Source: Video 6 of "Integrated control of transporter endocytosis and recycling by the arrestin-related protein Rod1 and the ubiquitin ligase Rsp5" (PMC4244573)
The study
The authors use live imaging in a microfluidics chamber to follow Jen1, a transporter that carries lactate and other monocarboxylates, when the carbon source is changed, and to test which proteins and compartments control where it goes.

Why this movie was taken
It is the uncropped wild-type recording used to compare Jen1 with two compartment markers. Two strains grown in lactate are mixed in one field. All cells express Jen1-GFP (green). Cells with a white asterisk on the first image also carry Sec7-mCherry, a marker of the trans-Golgi network; the others carry Vps17-mCherry, an endosomal marker (both red). Left panel: Jen1-GFP; middle: mCherry; right: merge. Spinning-disk confocal, 100x objective. The printed label reads LAC (lactate) at 00:00 and GLC (glucose) at 45:00; the clock is min:s, 91 frames, so about 30 s apart. No scale bar is visible in the frames checked.

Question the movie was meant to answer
Where is Jen1-GFP before and after glucose is added, and does it overlap with either marker, and if so when?

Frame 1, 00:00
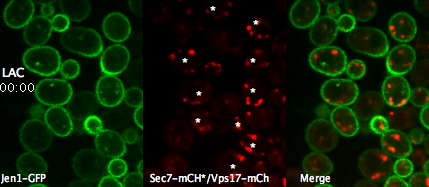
These budding yeast are living on lactate and hold most of their Jen1, a proton-coupled importer of lactate and other monocarboxylates, at the plasma membrane, where it can feed respiration. Jen1-GFP outlines most in-focus cells as a continuous rim, while the interiors, including the vacuoles, stay dim, so there is little sign of bulk internalisation. Some small cells, probably young daughters, have especially bright rims, perhaps because recent secretion was directed into them. Two Sec7 cells at lower right carry almost no Jen1, so expression is not uniform.

In other work, glucose triggers Jen1 endocytosis and degradation in the vacuole; Rsp5, a ubiquitin ligase, acts through arrestin-like adaptors. Rod1 shares the uptake step with Bul1 and is also needed for sorting to the vacuole afterwards (PMC6387238). Here Sec7, an Arf exchange factor, marks the trans-Golgi network as scattered bright bodies; Vps17, a retromer subunit, marks endosomes, more faintly.

The few internal Jen1 spots often sit on Vps17 endosomes, as expected for slow basal turnover. Across the Sec7 cells, overlap is no more than chance; the small bright cell shows some, but its crowded rim and Golgi make this weak evidence.

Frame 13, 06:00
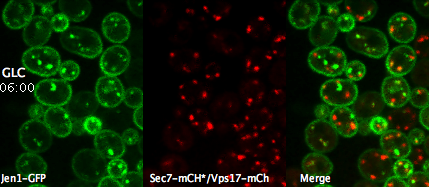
The cells have begun pulling Jen1 in from the plasma membrane, almost in step. For the first three to four minutes under the glucose label, most keep smooth Jen1-GFP rims and only occasional internal spots. By 05:00 spots are appearing in many cells, and by 06:00 they are more numerous and brighter, while many rims look weaker or grainier but persist. The lag probably covers glucose reaching the cells, Rod1 activation and Jen1 ubiquitylation, none of which is visible here. New synthesis is a less likely source, since glucose represses JEN1 in other work.

In the Sec7 cells, the brightest Jen1 bodies mostly lack Sec7, with partial overlap in a few. In the Vps17 cells, several Jen1 spots coincide with the faint Vps17 signal. Early cargo therefore seems to gather mainly in endosomes, with little trans-Golgi entry so far. Sec7 bodies rearrange throughout, including before the Jen1 spots multiply, so this is probably ordinary Golgi turnover and movement through the focal plane.

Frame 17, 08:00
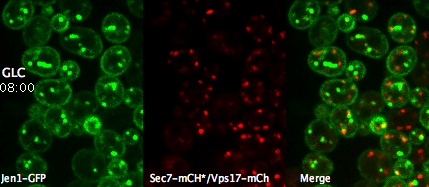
The cells are still taking Jen1 off the plasma membrane and are now concentrating it in a few large internal compartments, probably maturing endosomes. Between 06:00 and 08:00 the Jen1 bodies grow brighter and often cluster. In one Sec7 cell, separate bodies come together into a short bright row by 08:00. Endosomes could be fusing, docking beside the vacuole or simply receiving more cargo, and a single plane at 30 s intervals cannot separate these. Many rims have lost about a third of their signal and look grainier, so internalisation is well under way but incomplete.

The brightest bodies still lack Sec7, often lying beside it. Smaller, dimmer Jen1 spots behave differently: about a third of Sec7 bodies now coincide with one, roughly twice what random placement gives, whereas in lactate there was no excess. Some Jen1 is therefore probably reaching the trans-Golgi network while most gathers in endosomes. In the elongated Vps17 cell, nearly all Jen1 bodies match Vps17, and a rounded area free of Vps17, probably the vacuole, contains no GFP, so bulk vacuolar delivery is not yet evident.

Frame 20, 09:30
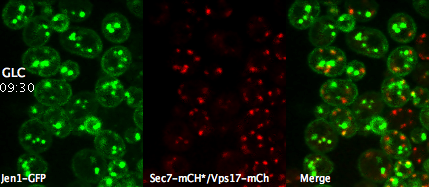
The cells keep moving Jen1 from the plasma membrane into endosomes, and their rims have fallen to roughly half of the starting signal. The dim cell near the top, which showed only faint spots at 08:00, has bright bodies by 09:30; it already carried a Vps17-matching Jen1 spot at 03:30 to 04:30, so it is not a late starter, and its weak moment at 08:00 was probably a matter of focus. Elsewhere the bodies are mostly larger or more numerous.

The Vps17 cells give the clearest support for an endosomal identity. In the one at lower left, Jen1 goes from one main spot to a row of about four, each matching a faint Vps17 spot.

In the Sec7 cell with the bright row, Jen1 compacts by 09:00 and then appears as two large bodies, so the row was probably a mobile cluster. Sec7 bodies crowd against it, overlapping only at the edges. Across the Sec7 cells, though, over 40% of Sec7 bodies now coincide with a Jen1 spot, more than twice chance, so transient trans-Golgi entry is likely. In the small bright cell, Sec7 itself has left the plane, so overlap cannot be judged. Vacuole-like interiors remain dark.

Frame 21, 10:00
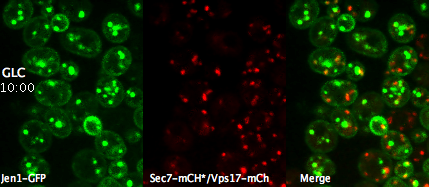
The cells are rearranging their Jen1-loaded endosomes rather than entering a new stage. In one Sec7 cell, a cluster near the periphery resolves into about eight separate bodies, while the dim central cell goes from several small spots to one prominent one. The Vps17 cell at lower left also loses its neat row. Opposite changes in neighbouring cells within 30 s point to endosome movement in and out of the focal plane, perhaps with some fusion, rather than a shared step.

The small bright cell now shows a strong, complete rim and has lost its large Jen1 patch. This is probably a change of focal level, not recycling, but it shows that this cell retains much more of its surface Jen1, nearly 90% of its starting rim when most cells keep about half. Sec7 is back in its plane and overlaps Jen1.

Elsewhere, large Jen1 bodies mostly touch Sec7 at their edges, while smaller ones coincide with it about as often as at 09:30, well above chance. Transient trans-Golgi passage of part of the cargo is therefore likely, although neighbouring organelles this small cannot be fully resolved. Vacuole-like interiors remain dark.

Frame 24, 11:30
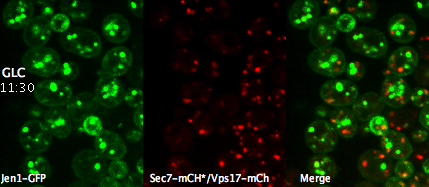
The cells now hold Jen1 mainly in large endosome-like bodies, and rims are down to about a third of their starting signal in most cells. The oval Sec7 cell left of centre turns a weak peripheral patch into one large, bright Jen1 body over successive frames. It had bright bodies at 06:00 to 08:30 that vanished from view at 09:00, so part of this gain is a return to the focal plane; the body is also larger than before, which fits fusion or continued cargo delivery. Its neighbour with about eight bodies keeps them largely separate but draws them toward the cell centre, with Sec7 mostly around them, so clustering does not require fusion.

In the small daughter-like cell to the left, unstarred but with Sec7-like bodies, two Jen1 bodies come together and overlap Sec7 at one edge, but by 11:30 the fainter Sec7 lies beside them. Individual contacts like this are brief, yet across the Sec7 cells overlap stays above chance, as expected if Jen1 passes through maturing Golgi compartments without residing there.

The small bright cell again shows internal Jen1 beneath its rim, supporting the focal explanation at 10:00. Vacuole-like interiors remain dark, so bulk degradation is not yet evident.

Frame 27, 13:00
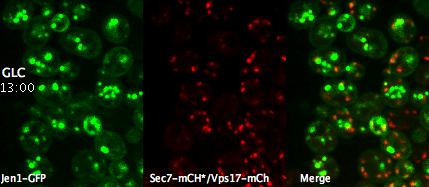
The cells keep Jen1 in mobile endosome-like bodies that repeatedly group and separate. In the oval Sec7 cell left of centre, the large body I described at 11:30 gives way to three by 12:00, two of which lie together at 12:30 before three are spaced out again. That body was therefore probably a cluster, or was seen at a favourable focal level, rather than proof of fusion.

The many-bodied Sec7 cell gathers its Jen1 into a central rosette of about eight bodies, with Sec7 mostly outside it. One small peripheral spot overlaps Sec7 at 13:00, and the small bright cell also shows overlap. These fit the wider pattern: about 40% of Sec7 bodies coincide with a Jen1 spot, over twice chance, while the brightest Jen1 bodies rarely carry Sec7. Part of the cargo is still probably passing through the trans-Golgi network.

Two Sec7 cells toward the right show hazy Jen1 patches as some discrete bodies disappear. These are probably out-of-focus endosomes; early vacuolar delivery is possible, but dark vacuole-like areas elsewhere argue against widespread delivery yet. In most cells the rim is now barely brighter than the cytoplasm beneath it, so most surface Jen1 has gone.

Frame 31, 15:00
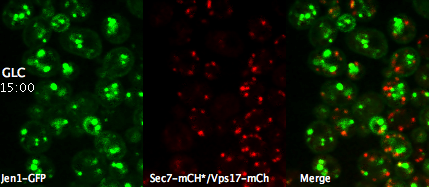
The cells now hold Jen1 in two forms, compact endosome-like bodies and a grainy haze beside them. At 13:00 I saw haze in two cells, but more Sec7 cells show it by 15:00. The rosette cell gains haze near bodies that stay sharp, and the Sec7 cell just below the oval one swaps several of its bodies for a granular patch. The small daughter-like cell on the left instead merges its separate bodies into one broad, bright mass from 14:00. Endosomes above or below the focal plane could still explain the haze, but so could small unresolved vesicles carrying Jen1 onward, or early vacuolar entry. The patchy texture makes a uniformly filled vacuole unlikely.

Sec7 bodies gather along one side of the rosette, mostly touching rather than merging with Jen1. The small bright cell keeps some Sec7 overlap through 14:30, shifting to edge contact by 15:00. Crowding in a small volume could mimic this, but the larger Sec7 cells also overlap more than chance, so limited trans-Golgi passage is probably continuing. Traces of rim remain in a few cells.

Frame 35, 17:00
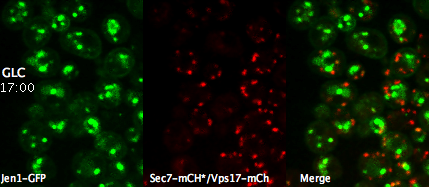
The cells keep much of their internalised Jen1 in endosome-like bodies, and the haze I noted at 15:00 is persisting in some. In the rosette cell it broadens across a rounded region beside bodies that stay sharp, with Sec7 around its edge; haze lasting this long is hard to put down to a single focal shift, so early vacuolar delivery is more plausible there. In the cell below the small bright one, a central haze lasts only from about 15:00 to 16:00 before the centre darkens again and one prominent spot remains, so there out-of-focus endosomes or passing vesicles are more likely. In the oval Sec7 cell left of centre, the haze curves over a dark area that could be nucleus or vacuole, and the small bright cell keeps a dark centre.

Trans-Golgi contact remains partial: in the small bright cell, Sec7 overlaps Jen1 strongly at 15:30 and 16:00, then mainly at the edge. Across the Sec7 cells, overlap is starting to fall but is still above chance. The dim central cell, probably carrying Vps17, shows a small Jen1 spot matching its marker at 16:30 and 17:00, consistent with endosomal cargo. Faint rims are now visible in only some cells.

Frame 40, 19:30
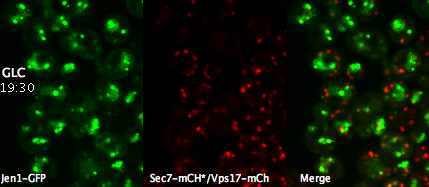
The cells are probably starting to pass Jen1 beyond the endosome-like bodies, unevenly from cell to cell. In the rosette cell, several bright bodies give way over successive frames to a smoother, rounded haze with only one or two bodies left, and Sec7 stays outside it. This favours early vacuolar delivery, although unresolved vesicles or focal drift remain possible. The cell below the small bright one does not follow: its Jen1 forms a grainy ring around a dark centre from 17:30, and the ring dims by 19:30 without the centre filling. The lower-left Vps17 cell keeps compact bodies, most of them matching Vps17.

Trans-Golgi contact is waning. The small bright cell shows Sec7 overlap at one edge of its Jen1 in most frames, and its daughter-like neighbour shows edge contact at 19:00 and 19:30. Across the Sec7 cells, overlap has fallen from over 40% of Sec7 bodies to about 30%, still above chance, as expected if transit through the Golgi is tapering off while cargo moves on. In the dim central cell, a small Jen1 cluster continues to match Vps17. Rims can no longer be told from the cytoplasm in most cells.

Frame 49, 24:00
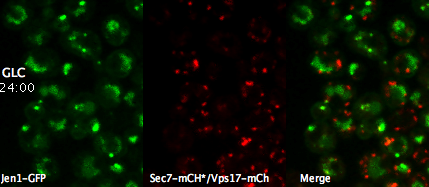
The cells are shifting more of their internalised Jen1 out of compact endosome-like bodies, most likely into the vacuole. The clearest case is the dim central Vps17 cell: from about 21:00 a smooth, sharply bounded GFP area appears beside the spots that match Vps17, and it persists through 24:00. The diffuse Vps17 signal is excluded from this area, so the GFP fills an organelle lumen, most likely a vacuole, where GFP usually outlasts the degraded transporter. The lower-left Vps17 cell does the same from about 22:00: its central row of bodies disappears as a smooth GFP area appears in a Vps17-free hollow, while one large bright body with little Vps17 stays on the opposite side. The rosette cell is also nearly all haze, with Sec7 around its edge.

Delivery is uneven. The cell below the small bright one still holds grainy Jen1 around a dark centre, and grainy crescents elsewhere could be vesicles crowded beside vacuoles.

The small bright cell keeps compact Jen1, with Sec7 overlapping it strongly at 21:30 and at one edge by 24:00. In the other Sec7 cells overlap has dropped to near chance, so most trans-Golgi passage is probably over.

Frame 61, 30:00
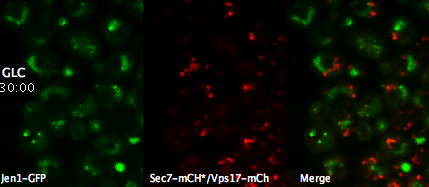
The cells are clearing Jen1 out of their bright compact bodies, most likely into vacuoles, at uneven rates. One Sec7 cell left of centre has smooth, rounded GFP lobes through about 27:00 that then lengthen into a dimmer arc, with Sec7 mostly outside, as expected if vacuole lobes were filling and merging. In the dim central Vps17 cell, the smooth area persists while the adjoining spots that match Vps17 weaken, and both are faint by 30:00. Bleaching may contribute to this dimming.

The small bright cell turns its compact Jen1 into a dimmer, smoother patch after 28:00. Sec7 still touches it at 28:30 and then disappears from the plane altogether, so the end of contact there says nothing about traffic. Several other Sec7 cells keep grainy crescents around a dark area that, without a vacuole marker, could be vacuole or nucleus; Sec7 bodies tend to collect on the side away from the crescent, and their overlap with Jen1 is now close to chance.

The lower-left Vps17 cell still holds one large bright body and two smaller ones beside its smooth, Vps17-free GFP area. It keeps both endosome-like and vacuole-like pools at once, so its delivery is slow or stepwise.

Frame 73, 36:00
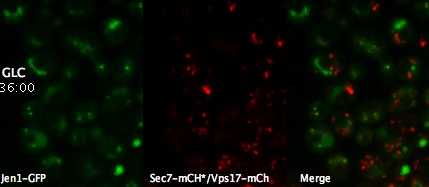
The cells are moving more Jen1-GFP from endosome-like bodies into what are probably vacuoles, and the lower-left Vps17 cell now shows this best. It keeps one large body and one or two small ones through 33:30, beside the dim smooth area it has had since about 22:00. The large body then collapses within about a minute, and between 33:00 and 36:00 the smooth area brightens by about 40%, leaving only small spots at its edge. The diffuse Vps17 signal stays excluded from that area. A gain in one pool as the other is lost, against general dimming, fits endosomes fusing with a vacuole and releasing GFP into its lumen, although no fusion is resolved and there is no vacuole marker.

Other cells stay out of step. The dim central Vps17 cell loses its smooth area yet keeps two small spots matching Vps17, so its view is partly focus-dependent and its delivery is incomplete. A Sec7 cell on the right halves the brightness of its crescent within about two minutes near 32:00, too fast for bleaching, so the crescent probably moved out of the plane. Some cells keep intense Jen1.

Sec7 bodies keep regrouping, mostly beside Jen1, with no lasting overlap to suggest continued trans-Golgi entry.

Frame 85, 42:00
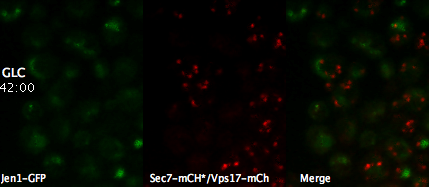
The cells are losing most of their remaining endosome-like Jen1 bodies, and what is left is increasingly a dim, smooth haze. In the dim central Vps17 cell, two Jen1 clusters matching Vps17 brighten at 37:00, shrink to one small spot by 40:00 and almost vanish by 42:00. The lower-left Vps17 cell loses its edge spots while its broad GFP area stays smooth, which continues to favour delivery into a vacuole.

GFP also fades in the crescent-bearing Sec7 cell and, late on, in the most intense bodies. Sec7 bodies stay sharp and bright, so a field-wide loss of focus is unlikely. Bleaching alone is also a poor explanation: by 42:00 about a fifth of the GFP seen at 06:00 is left here, whereas the matching recording of cells lacking Rod1, which keep much Jen1 at the surface, retains over half. Quenching by vacuolar acidity or slow breakdown of GFP probably adds to the loss, if both recordings were imaged and displayed alike.

Clearance remains uneven: a small left-hand Vps17 cell keeps two spots matching the marker, and some cells keep bright Jen1. Sec7 touches Jen1 only briefly, mostly at edges, giving no sign of late trans-Golgi accumulation.

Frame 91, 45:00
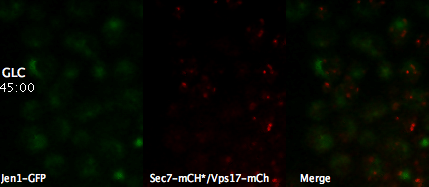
By the end of the recording, the cells have little compact endosome-like Jen1 left, and most of their GFP is smooth and dim, as expected if much of it has reached vacuoles. The small left-hand Vps17 cell loses its last bright spot, which overlaps the marker at 42:30, by about 43:00. The Sec7 cell near the top right turns its grainy patch into smooth haze. The lower-left Vps17 cell keeps its smooth, vacuole-like area, with small spots on its edge from about 42:30 that are faint by 45:00, so its delivery was not quite complete.

The crescent-bearing Sec7 cell holds its dim arc almost steady while GFP in the rest of the field keeps falling, so its loss has levelled off. Sec7 bodies become fewer and dimmer after 44:00, so a focal shift probably exaggerates the final smoothing.

Overall, Jen1 goes from the surface to bodies that mostly match Vps17 endosomes, with a transient above-chance overlap with Sec7 between about 06:00 and 20:00, then probably to vacuoles. Passage of part of the cargo through the trans-Golgi network is supported, though not resolved vesicle by vesicle; lasting residence there is not.

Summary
These yeast import lactate through Jen1 and remove it from the surface once glucose arrives. At 00:00 in lactate, Jen1-GFP outlines most cells. Smooth rims mostly persist for three to four minutes under the glucose label, then spots appear in many cells by 05:00-06:00. In other work, Rsp5 acts through arrestin-like adaptors: Rod1 shares uptake with Bul1 and is also needed to sort Jen1 to the vacuole (PMC6387238); none of this is visible here. Rims fall to half by 9-10 min in most cells and merge with the cytoplasm by about 13:00, while Jen1 gathers into bright, mobile bodies. Rims stay clear to the end in many rod1-deletion cells, so their loss here is not bleaching.

From 15:00 haze appears beside the bodies. From about 21:00 to 36:00 several cells replace bodies with smoother GFP areas, probably vacuoles, at different rates. By 45:00 most GFP is dim and diffuse. At 42:00 about a fifth of the 06:00 signal is left, against over half in the rod1-deletion recording, so bleaching alone is a poor explanation, although focus and display may differ.

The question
The movie largely answers this. Jen1 starts at the plasma membrane (00:00) and moves to internal bodies (06:00-15:00). In Vps17 cells the match is strong: already some in lactate, then about 65-85% of Vps17 spots carry Jen1 through most of 05:00-36:00, against about 10% for random placement, including most of the brightest bodies. In Sec7 cells, overlap is at chance in lactate, rises from 05:30-06:00, reaches over 40% of Sec7 bodies against about 17% expected at 09:00-15:30, and returns to near chance after about 20:00. It involves mostly small, dim Jen1 spots; under about 10% of the brightest bodies carry Sec7. Transient trans-Golgi passage of part of the cargo is therefore supported, as in the companion recording where overlap is arrowed within 3-6 min. Whether the Golgi comes before or after endosomes is not shown; elsewhere endocytic cargo can enter a Golgi sub-compartment before Sec7 arrives (PMC10361720). Vacuolar delivery is likely: smooth GFP fills hollows that exclude diffuse Vps17 (21:00-36:00), and one gains GFP as the cell's large body disappears (33:30-36:00). There is no vacuole marker, and single planes at this resolution cannot separate touching organelles.

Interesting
1. Cells begin internalising Jen1 almost together, mostly at 4-6 min, but clear it out of step. At 30:00 one cell holds sharp bodies and a filled lumen side by side while others have crescents or haze. Late sorting or vacuolar fusion may vary more than the initial signal. Confidence is moderate; z-stacks, single-cell tracking and a vacuole marker would test it.

2. Two small cells with bright rims in lactate keep nearly 90% of that rim at 10:00 and take about 15 min to halve, against 9-10 min in most cells. Two other small cells, one also bright, lose theirs at the usual rate, so size alone does not explain it. Uptake may be saturated where Jen1 is abundant, or new Jen1 may still arrive. Confidence is low to moderate; bud-scar staining with whole-cell surface measurements, or photoconvertible Jen1, could decide.

3. Sec7 bodies are spread around the cell until about 22:00 and then become increasingly grouped on one side, often opposite Jen1 crescents. Glucose may reorganise the Golgi, or enlarging vacuoles may crowd it. Confidence is low to moderate, because only one plane is seen and focus drifts late. Z-stacks with a vacuole marker, a second Golgi marker and a lactate-only control would test it.

